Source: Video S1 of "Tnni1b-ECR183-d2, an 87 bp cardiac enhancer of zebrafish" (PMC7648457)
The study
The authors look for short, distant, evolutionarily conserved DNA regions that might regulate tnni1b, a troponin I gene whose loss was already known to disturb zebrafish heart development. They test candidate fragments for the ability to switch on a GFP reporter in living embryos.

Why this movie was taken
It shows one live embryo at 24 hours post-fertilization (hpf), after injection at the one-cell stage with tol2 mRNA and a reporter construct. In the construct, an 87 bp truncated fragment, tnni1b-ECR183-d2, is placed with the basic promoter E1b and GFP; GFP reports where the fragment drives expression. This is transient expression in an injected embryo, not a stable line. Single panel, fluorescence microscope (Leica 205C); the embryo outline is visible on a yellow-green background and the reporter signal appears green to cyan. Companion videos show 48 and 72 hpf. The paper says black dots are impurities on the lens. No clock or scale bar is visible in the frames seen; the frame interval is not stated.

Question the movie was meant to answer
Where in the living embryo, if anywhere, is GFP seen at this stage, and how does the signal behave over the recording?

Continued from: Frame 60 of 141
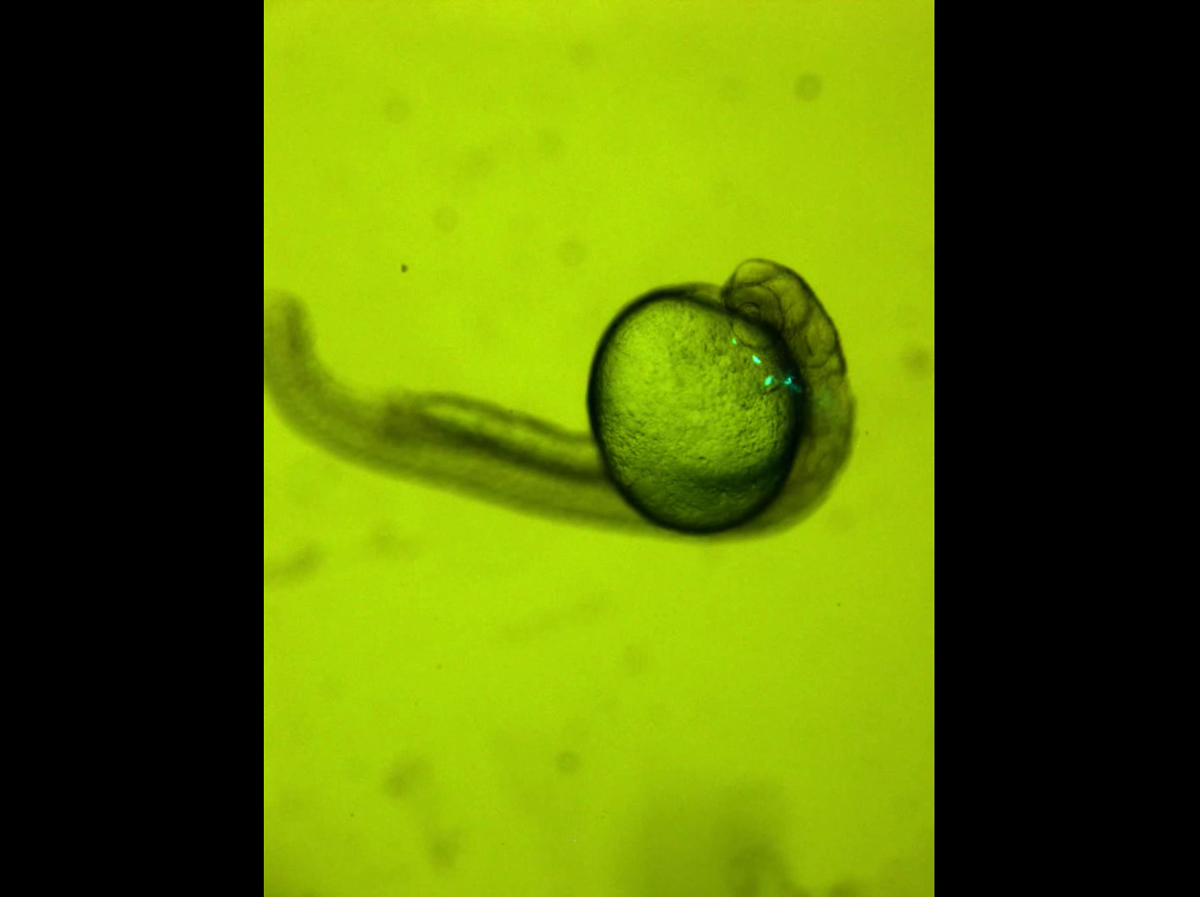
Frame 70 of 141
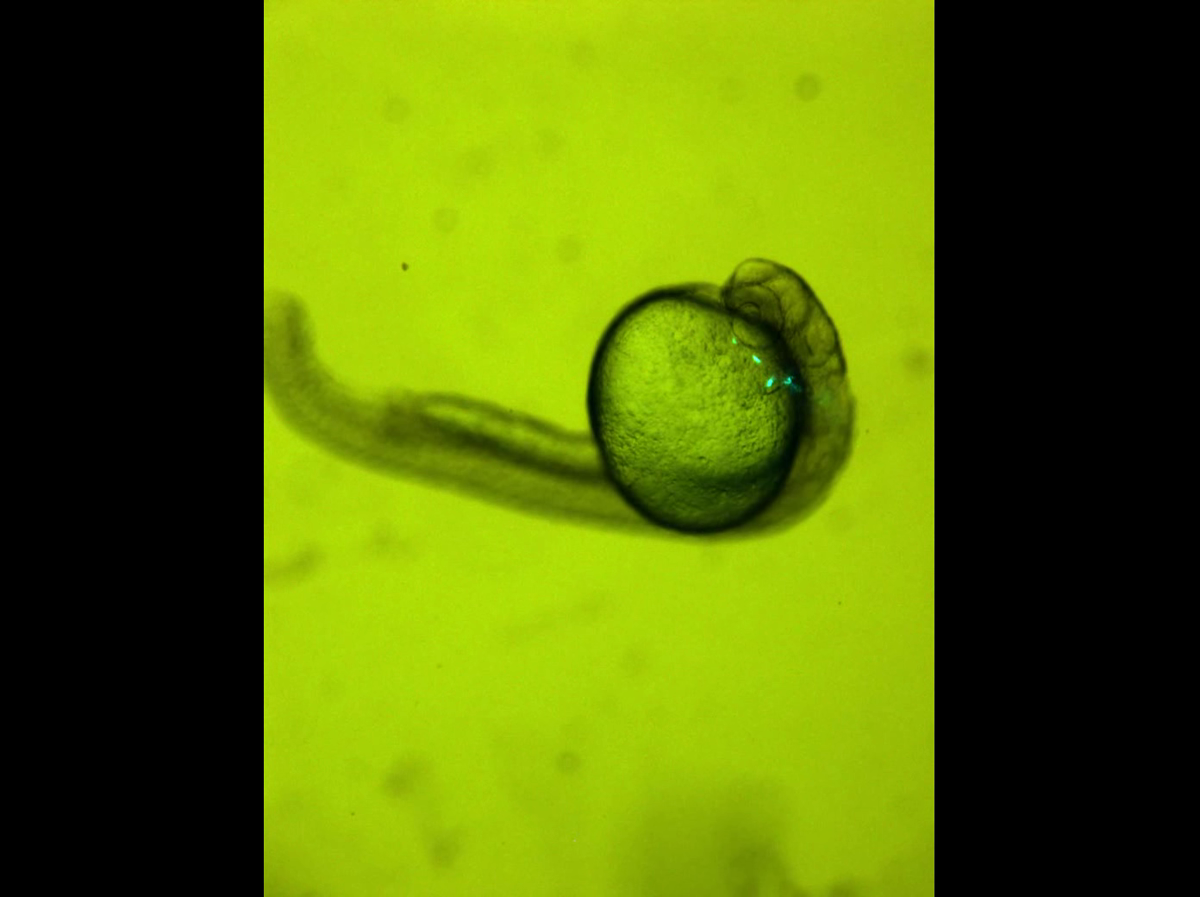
The heart-region tissue is relaxing: the yolk-side cell moves steadily back toward its resting place, regains its tilted, upright shape, and becomes less level with its neighbour at the yolk margin. The stretch between it and the labelled cell nearer the eye lengthens again, while the stretched gap on its other side closes. The whole sequence now makes a smooth out-and-back movement in the same cells, which is much stronger evidence for a contraction than a single shift.

The return is slower than the pull, as expected if active shortening is followed by passive elastic recoil and refilling, though this recording does not measure force or flow. The cell nearest the eye, the cell at the yolk margin, the head and the yolk outline stay nearly still. GFP brightness varies a little as the cells tilt and move, without any new cell becoming visibly positive. Trunk and tail stay without clear signal.

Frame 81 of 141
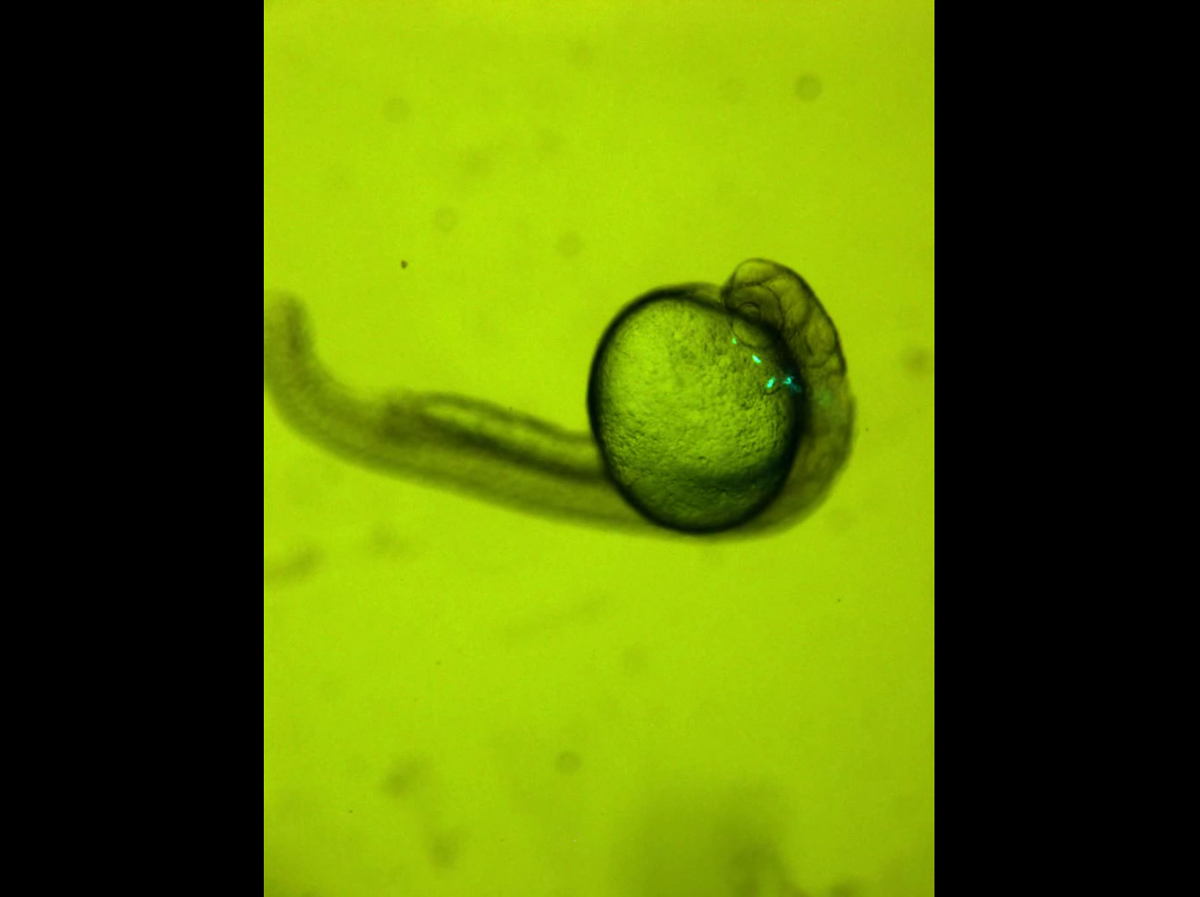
Relaxation is almost complete. The yolk-side cell of the brightest cluster is back within a fraction of its width of the place and tilted shape it had before the contraction, and the spacing to its labelled neighbours has returned to nearly the resting value. One full contraction and relaxation has therefore passed through these cells, while the head and yolk outline held still.

Return to the same position shows that the cells are anchored in elastic tissue and were not migrating. It makes heart wall the most likely source of the movement. It does not prove that every labelled cell is itself muscle, because pericardium, endocardium or skin attached to a contracting tube would be pulled in the same way. No new cells become visibly positive, and trunk and tail remain still and without clear signal.

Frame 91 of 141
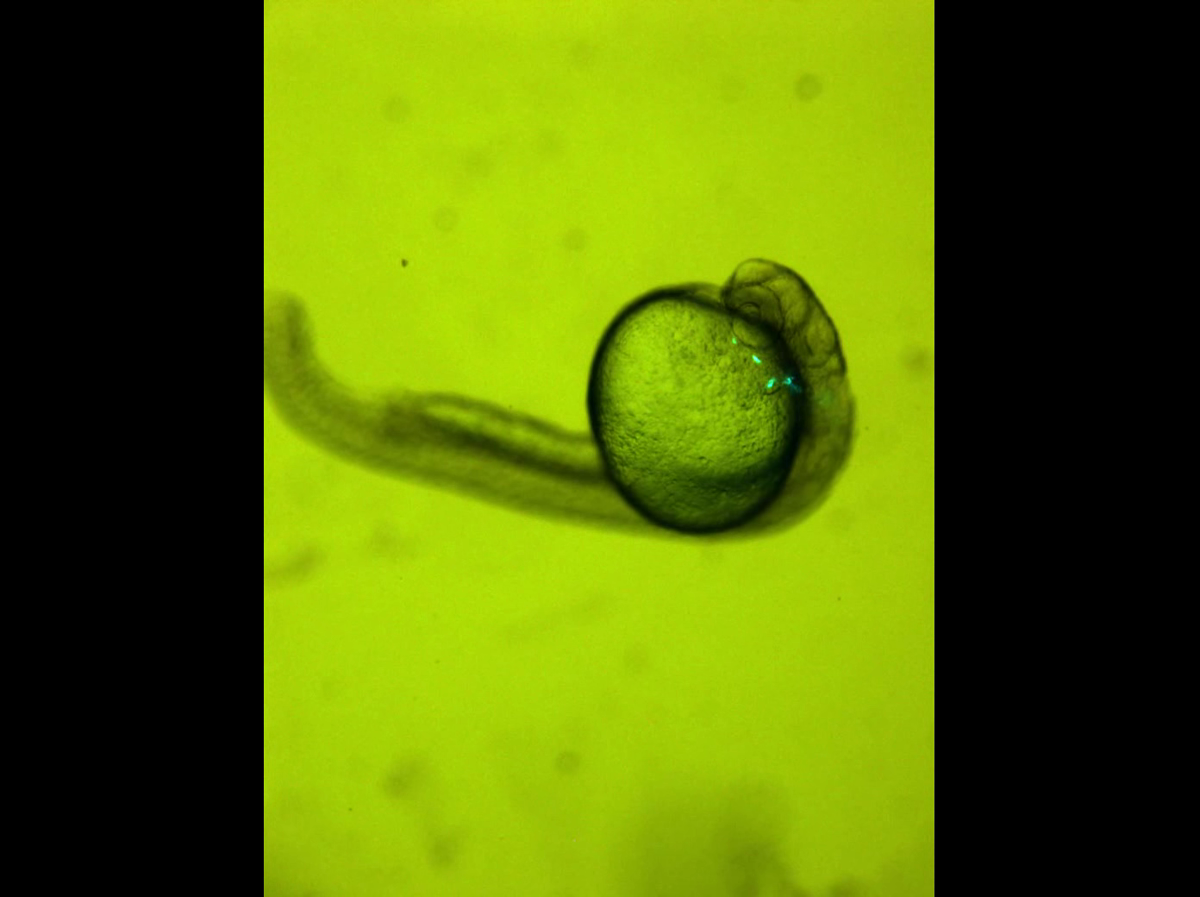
The GFP-positive cells are at rest in their row over the anterior yolk. The yolk-side cell settles by its last small fraction and then stays put, with no twitch or coil of the body. A pause after a full contraction and relaxation fits the interval between beats of a slow early heart.

The faint haze beyond the yolk edge, behind the brightest cluster, is still in the same place. That persistence makes random noise less likely: it is probably GFP from labelled cells deeper in the tissue, blurred by depth, or light scattered from the bright cluster. If it is deeper cells, the labelled domain reaches a little beyond the sharp row, but they cannot be assigned to heart, pericardium or another tissue here. Trunk and tail remain without clear signal.

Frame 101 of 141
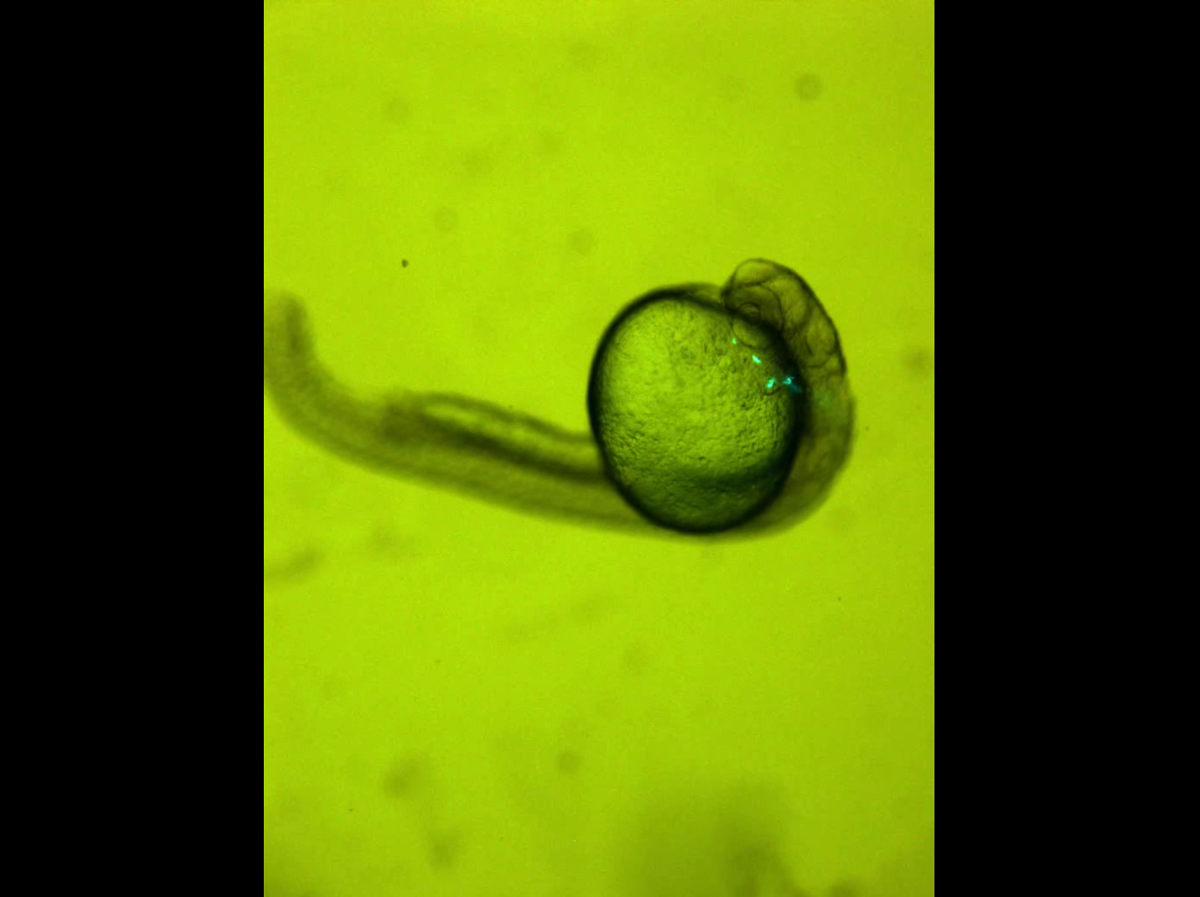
The heart region stays in its pause: the GFP-positive cells hold their positions over the anterior yolk, and no new cell becomes visibly positive. The stillness now serves as a baseline, because the earlier displacement was several times larger than anything seen here.

The labelled cells differ a little in form: those nearer the eye are compact, whereas the part of the brightest cluster at the yolk margin has an irregular outline with short arms. That could be several neighbouring cells inheriting the construct together, as descendants of one early blastomere often do, or a spread cell with extensions, such as a pericardial cell. Overlap at the curved yolk edge could give the same outline, so shape does not settle identity. This irregular part hardly moved during the contraction, so it may lie on a fixed end of the tube or outside the contracting wall. Trunk and tail remain without clear signal.

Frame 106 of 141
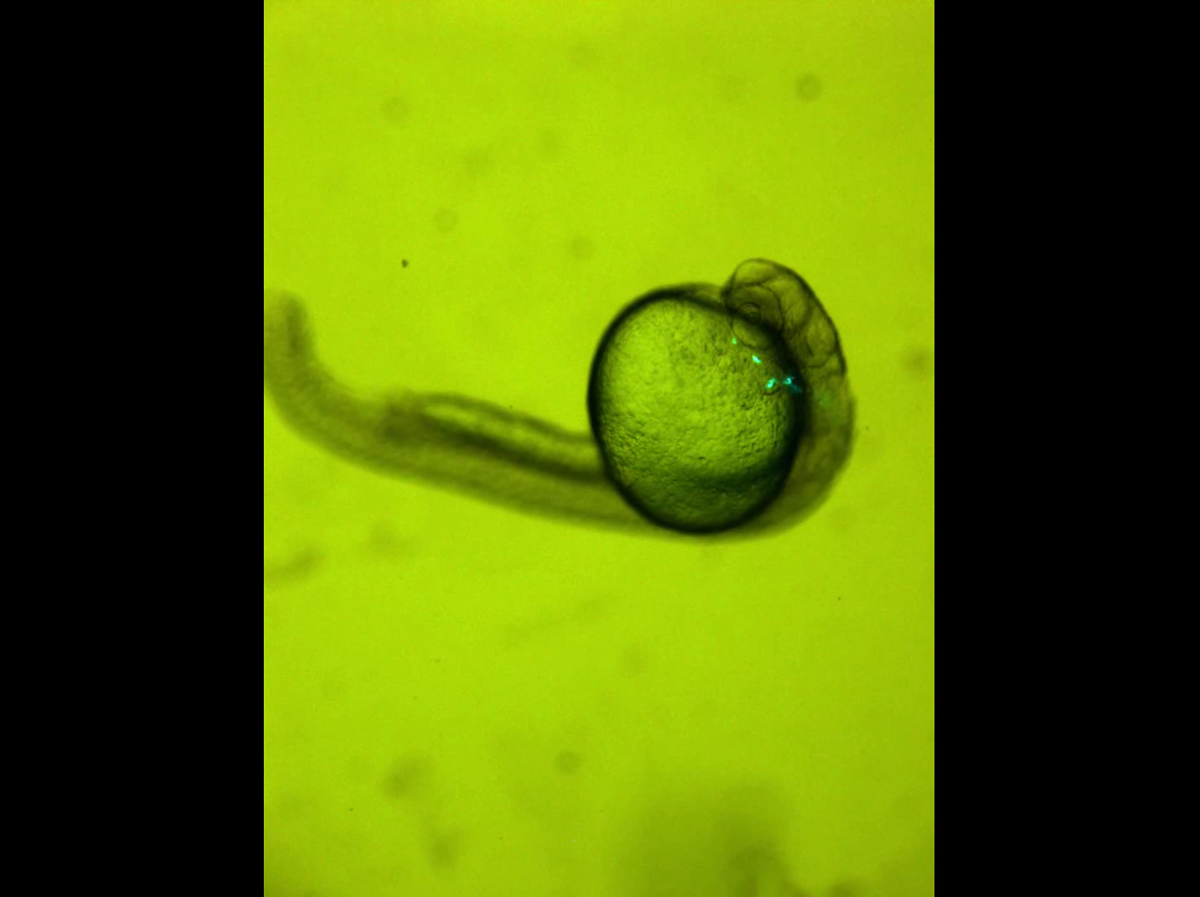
The embryo does not visibly change over this short interval: the GFP-positive cells keep their positions and outlines from below the eye to the yolk margin, and the head, yolk and trunk stay still. The irregular part of the cluster keeps its short arms without extending or withdrawing them, so there is no sign of crawling.

The interval lies within the pause after the earlier contraction. That contraction and its relaxation took about 45 frames, so five quiet frames say little about whether the cells can contract; each captured image is also held for about five frames, so only two or three different moments are sampled here. The anterior location of the reporter signal stands.

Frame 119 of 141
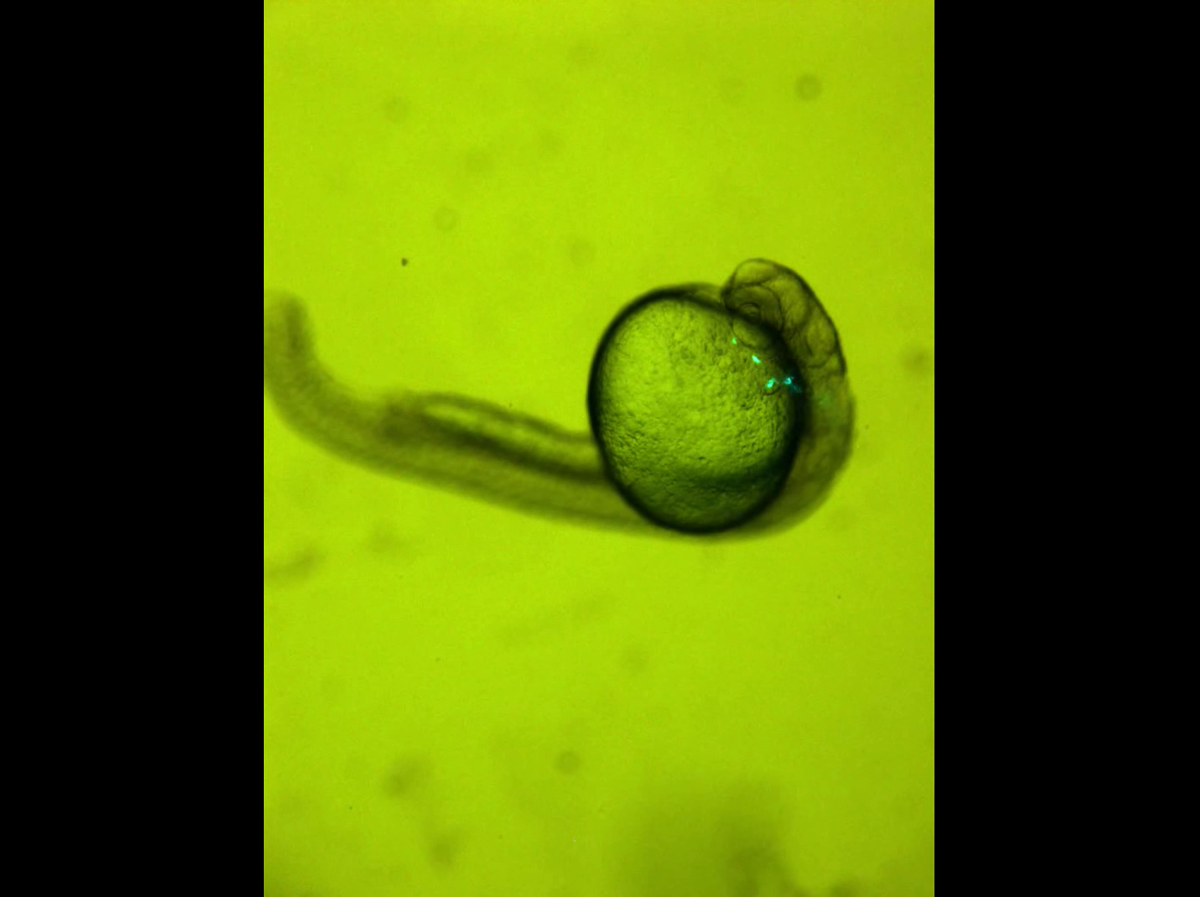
The pause continues through this longer interval. The GFP-positive cells keep their order and spacing over the anterior yolk, the irregular part of the cluster neither extends nor withdraws its short arms, and head, yolk and trunk stay still. The tissue has now been quiet since about frame 81, nearly as long as the contraction and relaxation together lasted, which points to a slow rhythm with a long rest phase or to irregular early beats.

The fixed resting positions bear on one further possibility. In zebrafish generally, circulation is established around 26-30 hpf (PMC13262856), and blood returns to the heart across the yolk surface near these cells. Labelled cells carried by that flow would be displaced and would not come back to the same place, so the GFP marks cells attached to tissue. This does not by itself separate myocardium from pericardium, skin or vessel lining.

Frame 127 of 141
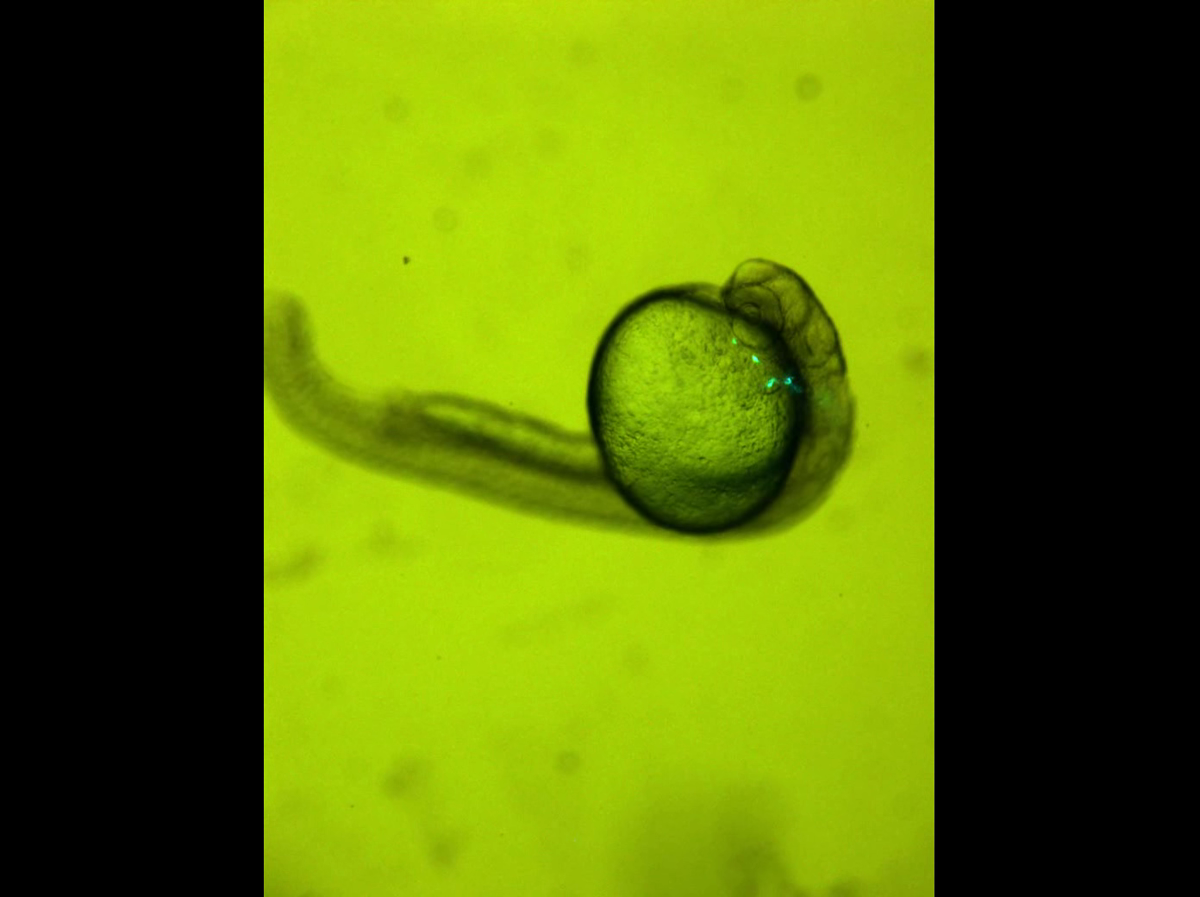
The pause seems to be ending. Toward the close of this interval the second labelled cell from the eye dims and edges slightly toward the eye, while the yolk-side cell of the brightest cluster has barely moved. The same cell made the same small change at about frame 34, just before the earlier contraction, roughly 93 frames ago. Recurrence of the same early step in the same cell makes chance flicker unlikely and suggests that a second contraction is beginning on the eye side of the row.

The head, yolk and trunk stay still, so this is a local event. The slight dimming is probably the cell tilting or moving in depth as tissue beneath it shortens, since GFP itself is too stable to fall and recover so quickly. The reporter remains confined to a few anterior cells, with no clear signal in trunk or tail.

